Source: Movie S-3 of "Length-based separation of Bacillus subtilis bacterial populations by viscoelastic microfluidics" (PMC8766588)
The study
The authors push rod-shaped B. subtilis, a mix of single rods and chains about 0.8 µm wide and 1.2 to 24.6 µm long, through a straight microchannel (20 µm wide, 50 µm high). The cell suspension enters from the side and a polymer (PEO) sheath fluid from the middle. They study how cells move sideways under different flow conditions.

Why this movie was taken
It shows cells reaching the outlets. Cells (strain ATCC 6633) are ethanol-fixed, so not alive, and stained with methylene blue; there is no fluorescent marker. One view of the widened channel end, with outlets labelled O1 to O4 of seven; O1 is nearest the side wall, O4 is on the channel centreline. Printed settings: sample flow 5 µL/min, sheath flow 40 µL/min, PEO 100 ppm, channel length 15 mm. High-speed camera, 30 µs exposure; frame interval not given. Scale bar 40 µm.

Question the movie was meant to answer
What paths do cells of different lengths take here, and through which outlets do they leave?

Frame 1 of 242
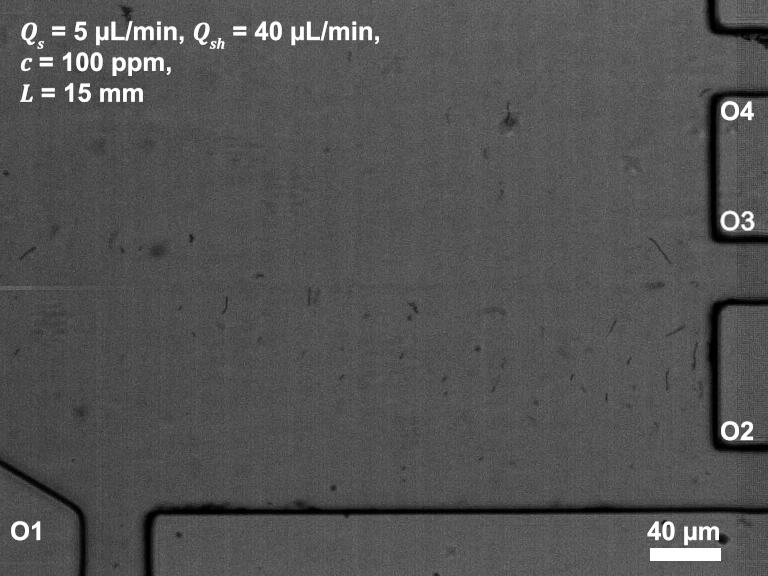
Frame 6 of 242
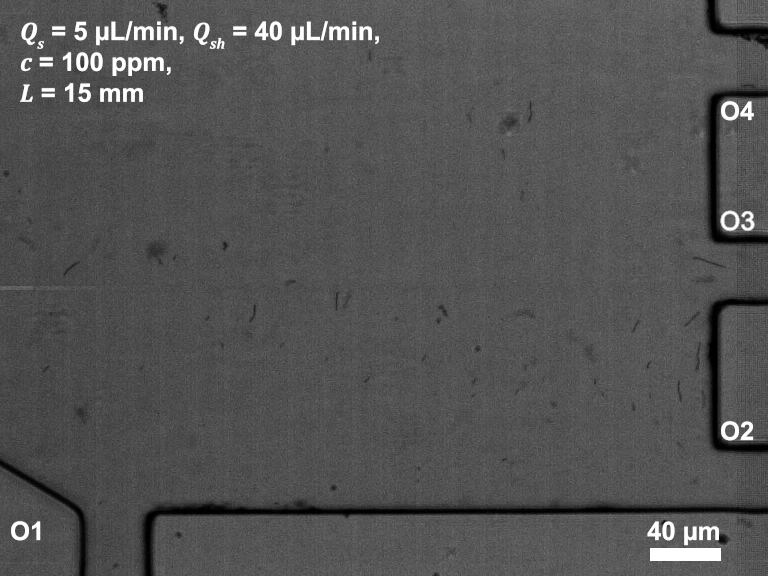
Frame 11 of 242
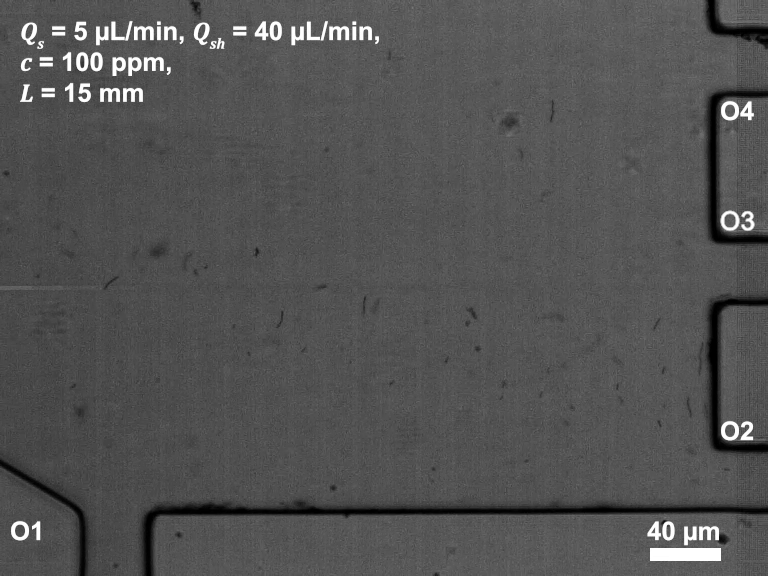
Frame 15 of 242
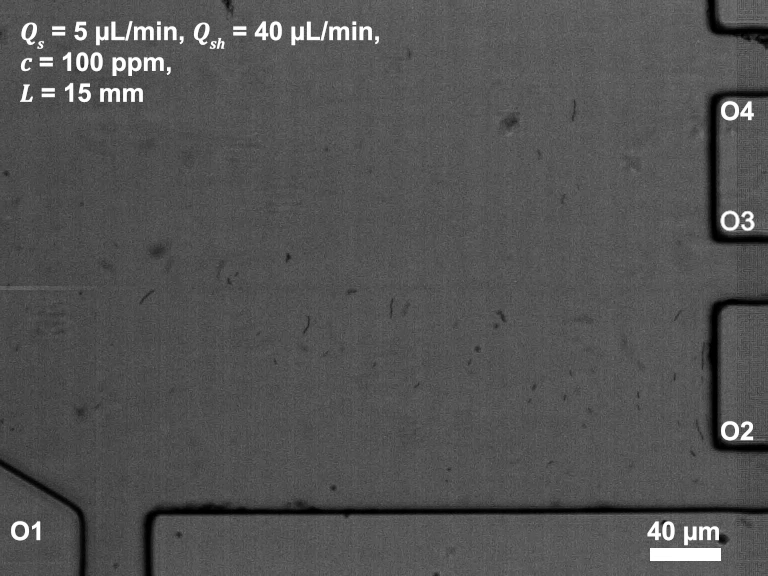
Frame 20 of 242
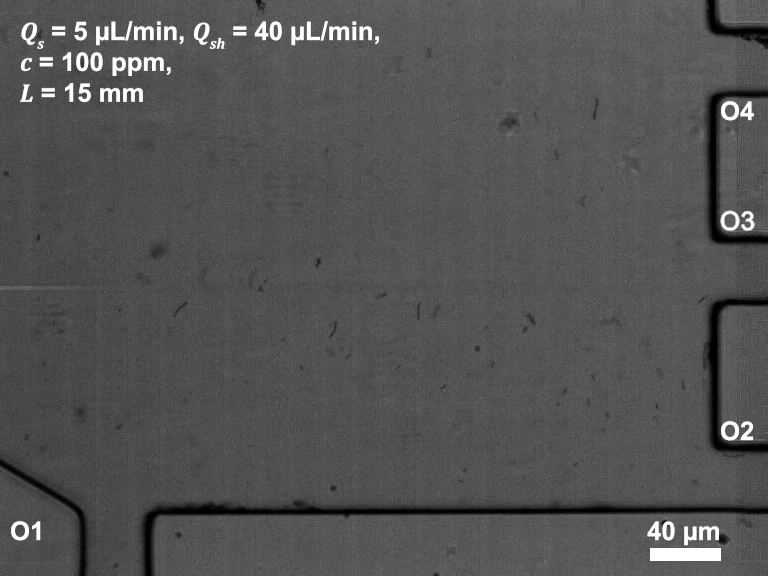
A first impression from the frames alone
Too few cells leave by O1 for an unmigrated sample stream, so even short cells may have moved into the PEO sheath. Frames: very few cells turn into O1, although its mouth looks about as wide as those of O2 and O3, and the short cells mostly approach O2. Settings: the sample is 5 of 45 µL/min, about 11% of the flow, or about 6% per side if it enters along both walls. Established: without migration or secondary flow, cells stay in their share of the flow. Inference: if the seven outlets take similar shares (about 14% each), unmigrated cells should nearly all leave through O1. The length contrast would then be between cells that moved some way and cells that moved further, not between cells that moved and cells that did not.

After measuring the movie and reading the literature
Many short bacteria also leave the wall stream
In one movie 27 of 122 cells leave by the side-wall outlet, not "very few", but that outlet drains more liquid than the sample stream beside it, and 39-59 of 57-77 cells under 5 µm lie inward of the sample's expected share, a shift the paper's own plots already show.

Two needed tests could not be run: nothing marks the sample/sheath boundary with cells present, and the PEO-free images in the supplement would not open. So whether cells lie in PEO, and whether PEO is needed, is untested.

The first reader said too few cells leave by O1 for an unmigrated sample stream, so even short cells must have moved inward. The count is overstated. After removing duplicate frames and correcting an uneven frame cycle, I tracked 90% of detections. Of 122 cells, 27 left by O1, 55 by O2, 34 by O3 and 6 by the visible part of O4. O1 takes 22%, and its cells are small and easy to miss in stills. Below 5 µm, 25 of 77 used O1 and 42 used O2; counting at one gate only, O1 had 25 of 57. Below 3 µm, 12 of 22 used O1. In S-2, 23 of 53 cells under 5 µm used O1 and none of 46 longer ones.

The flow argument survives. Cell speeds put O1 at about 13.5% of total flow, with a 2% match between two sections. The sample is nominally 5.6% per side, so unmigrated cells should fit inside O1. Its expected edge is y=419; a band of 19 cells lies on the wall side, followed by a sparse gap. Only 18 of 57-77 cells under 5 µm are in that band; 39-59 lie further in. S-2 agrees: 34 of 53 lie inward.

Evidence against a broad claim: in S-2, 10 of 12 cells under 3 µm remain in the band, and 9 of 20-22 in the main movie. The claim therefore fits cells of roughly 3-5 µm, not the shortest. My 10 of 77 short cells in O3 exceed the paper's 5%, so some lengths are probably wrong, and my O1 share is below the paper's 61%.

Position is seen; movement by lift is inferred. Wall lift alone pushes in this direction, and the paper says short cells leave the wall in Newtonian fluid.

The source already holds the result: all length groups drift inward, short cells grade inward with length and with channel length, and about a third of their yield is in O2. The nearest other study explains crossing by stream width and particle size, though its E. coli did not cross. What is left is small: O1 drains more than the sample stream, so its catch mixes unmigrated and slightly displaced cells.

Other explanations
1) O1 is starved of flow. Test run: O1 carries about 13.5% of the total, and all outlets have serpentine resistors. About 3%.
2) The sample stream is wider than its flow share (junction swirl, secondary flow, unequal split), so short cells were carried, not migrated. Against: the paper states a layer of about 1.7 µm measured with 0.79 µm beads, thinner than my estimate of about 2.9 µm from a parabolic profile; and a sparse gap follows the wall band. For: those beads ran in PBS/PBS, I could not view the figure, and the mismatch with 2.9 µm is unexplained. About 10%.
3) Collisions or adhesion push short cells inward; the paper offers this for short cells in O3. Untested. About 10% as main cause.
4) Length errors: dim or broken-up long cells counted as short. Probably part of the 10 short cells in O3. About 7% as main cause; blur mostly lengthens cells.
5) First-reader miss: dim wall-band cells overlooked in stills. True of 'very few'; it does not remove the flow argument.

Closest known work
Nearest: PMC8766588 (source, opened): already reports inward drift of 1-5 µm cells and about a third of their yield in O2. Left as new: only the measured O1 flow against sample flow.
PMC10803301 (opened by passages): 100 ppm, 600 kDa PEO sheath; wall lift brings spheres to the interface and stream width over diameter decides whether they cross; E. coli stay in the Newtonian stream. Same physics, but its bacteria did not cross.
PMC5210221 (opened by passages): bacteria in PBS beside a 500 ppm PEO sheath, 82% stay at the side outlet; opposite emphasis, much lower flow.
PMC10608855 (opened by passages): T-shaped channel, PEO in the sample; 2.1 µm beads stay near the wall.
PMC13204369 (abstract only): 50 ppm PEO sheath focuses 1 µm beads to the centreline.

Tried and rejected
A tracker at constant frame time used under 30% of detections; replaced after the 1,1,1,2 cycle was found. A first wall fit for S-1 was wrong on one side (22.9 against 30.5 degrees) and redone. Supplementary images could not be viewed. S-2 has a freeze and speed changes, so I used its counts and only a within-O1 flow ratio. 'Even the shortest cells moved' was dropped because S-2 shows 10 of 12 cells <3 µm in the wall band.

